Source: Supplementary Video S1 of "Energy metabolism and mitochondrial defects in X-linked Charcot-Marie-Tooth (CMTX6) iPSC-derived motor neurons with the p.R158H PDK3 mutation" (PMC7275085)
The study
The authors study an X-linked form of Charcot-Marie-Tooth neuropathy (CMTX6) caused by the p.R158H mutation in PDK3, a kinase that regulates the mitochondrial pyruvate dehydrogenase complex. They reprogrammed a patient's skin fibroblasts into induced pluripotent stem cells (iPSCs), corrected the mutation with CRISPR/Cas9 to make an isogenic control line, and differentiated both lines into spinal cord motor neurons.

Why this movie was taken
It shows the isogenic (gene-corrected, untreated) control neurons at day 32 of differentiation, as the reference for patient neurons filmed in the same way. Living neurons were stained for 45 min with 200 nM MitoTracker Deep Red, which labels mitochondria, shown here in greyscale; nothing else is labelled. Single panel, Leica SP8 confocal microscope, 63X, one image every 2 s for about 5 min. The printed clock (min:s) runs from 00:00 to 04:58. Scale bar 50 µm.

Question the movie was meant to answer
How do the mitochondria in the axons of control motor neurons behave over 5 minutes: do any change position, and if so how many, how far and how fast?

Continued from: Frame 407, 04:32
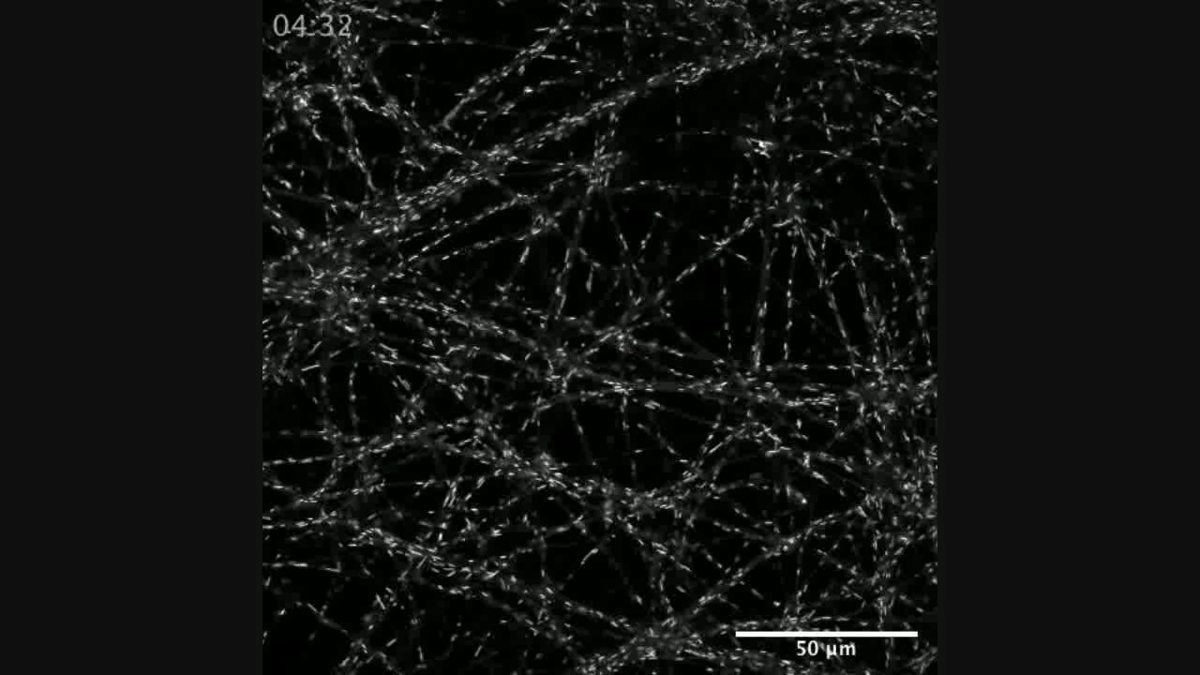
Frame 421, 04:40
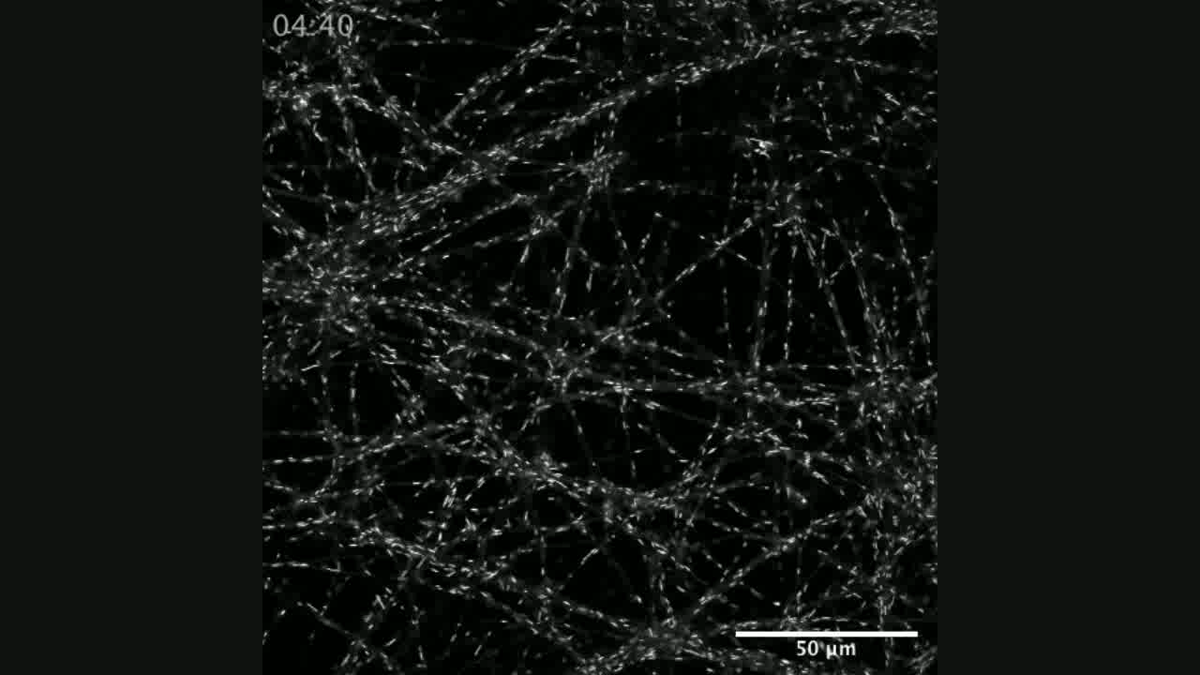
The axons keep most of their mitochondria docked for another 8 s, with no visible redistribution but continuing traffic. The mitochondrion on the fan neurite moves another 8 µm or so toward the left-hand junction, passing the place where a docked organelle sits. In the lower mesh a different one covers about 10 µm at 1.2 µm/s, the fastest run I have followed. Organelles still moving at such speeds imply well-fuelled motors in these corrected axons, although speed alone does not measure ATP.

The short oblique group below the bundle running right from the central junction holds its place and angle. Since it was already stationary over the previous 16 s, it has now stayed put for about 24 s, in which steady transport at 0.5 µm/s would have carried it about 12 µm. The cluster above the right-hand fan also stays put. Anchoring therefore gains a little over a brief pause, though stalled motors would look the same.

Part of the difference at 04:40 comes with a change in rendering across the whole field. I see no clear return of the compact body beside the upper-central junction.

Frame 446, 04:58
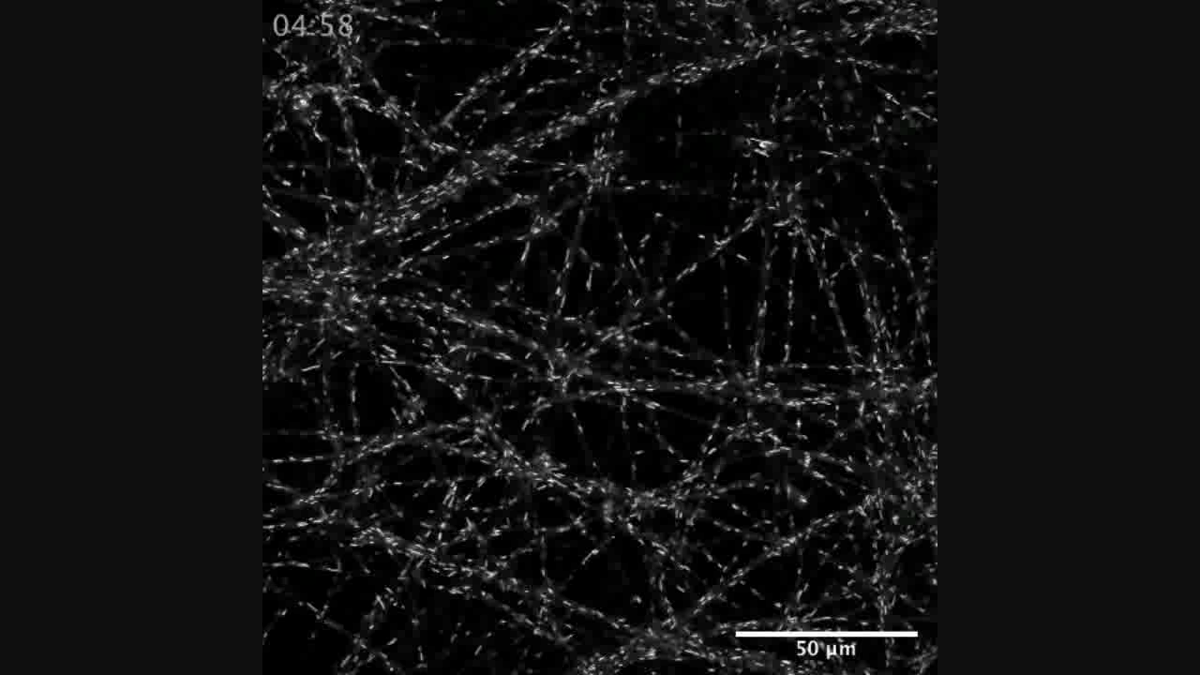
The axons end the recording as they began, with most mitochondria docked and a minority in motor-driven runs. In the crowded mesh below the right-hand bundle, one mitochondrion travels about 20 µm in these 18 s, near 1.1 µm/s. The run on the thin diagonal neurite beneath the fan finishes by about 04:48, having gone about 42 µm at close to 1 µm/s. Runs at the end are as fast as those in the first minute, so imaging has not visibly slowed transport.

The long oblique rod just below the left-hand junction keeps its place and angle, as does the cluster above the right-hand fan, although steady transport at 0.5 µm/s would have carried each about 9 µm. The cluster has now held since at least 02:16, so anchoring fits it better than a brief pause; a long motor stall remains possible.

For the control baseline, this means persistent docking plus brisk runs at roughly 0.4–1.2 µm/s over some 10–45 µm, in both directions on some neurite paths. The moving fraction remains uncertain, because runs in thick bundles are hidden, and outward and return directions cannot be assigned without cell bodies in view.

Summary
These gene-corrected motor neurons keep most axonal mitochondria docked while a minority travel quickly between them. Mitochondria supply ATP and buffer calcium far from the cell body. Kinesin-1 and dynein move them through Miro/TRAK adaptors, and syntaphilin anchors them to microtubules [PMC10011603]; human motor neurons lacking syntaphilin have more moving mitochondria [PMC12590865]. Here, axon paths and overall distribution changed little from 00:00 to 04:58. Many mitochondria never left their places, such as the long side-branch rod and the cluster above the right-hand fan. Through them ran single mitochondria, from the first seconds to the last, passing stationary neighbours and keeping to axon paths as motor cargo would. Docking was not always permanent: the oblique rod below the left-hand junction slid about 3 µm between about 02:00 and 02:22 and then held. No wave of transport, local depletion or general loss of staining appeared. Stable staining is weak evidence about membrane potential, because this type of dye is thought to stay largely bound once loaded. A compact body beside the upper-central junction came and went, probably through focus, and is not good evidence of axonal transport.

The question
Yes, some mitochondria change position. I followed 22 clear runs along axons. They covered about 10–45 µm (median about 21 µm) at 0.4–1.2 µm/s (median about 0.8 µm/s), mostly without visible pauses. This matches the 300–900 nm/s reported for return transport in vivo [PMC10011603] and about 1.1 µm/s in three-week human motor neurons [PMC12590865]. The runs were picked for being long and clear, so their number is a minimum and the averages lean toward fast movers. Some neurite paths carried repeated runs one way: the fan neurite toward the left-hand junction at 00:00 and 04:20. Others carried runs both ways: the diagonal neurite beneath the right-hand fan at 03:04 and 04:04. Outward and return directions cannot be assigned, because no cell body is identifiable.

Most mitochondria do not move far. Of about 1,700 bright spots at the start, 57% of their positions still held one at the end, against about 15% expected by chance. That suggests about half were in place after five minutes, probably an underestimate because of focus and slow creep. Clear runs were few beside this population, but bundles hide others, so I cannot give an exact moving fraction.

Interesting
1. The cluster above the right-hand fan persists for the whole recording, though its outline becomes more compact over the first two minutes. It could mark a branch point, synaptic site or other place of high energy demand, or simply crossing axons. I am confident that it persists, but not why. Staining for syntaphilin and synaptic markers, with z-stacks, would test this.

2. Moving mitochondria pass docked ones at nearly full speed. Docking may therefore act on single organelles and leave other microtubules in the same axon free, or the two may lie in neighbouring axons of one fascicle. I am confident that they pass, but not that they share an axon. Sparse membrane labelling of single axons would decide it.

3. The compact body lies at nearly the same place at 00:00 and 02:40, and about 4 µm away at 01:36 and 03:52. It may be one object, perhaps tethered debris or a swollen mitochondrion in a loose process. My confidence is low. Fast z-stacks with membrane and outer-mitochondrial-membrane labels would tell.

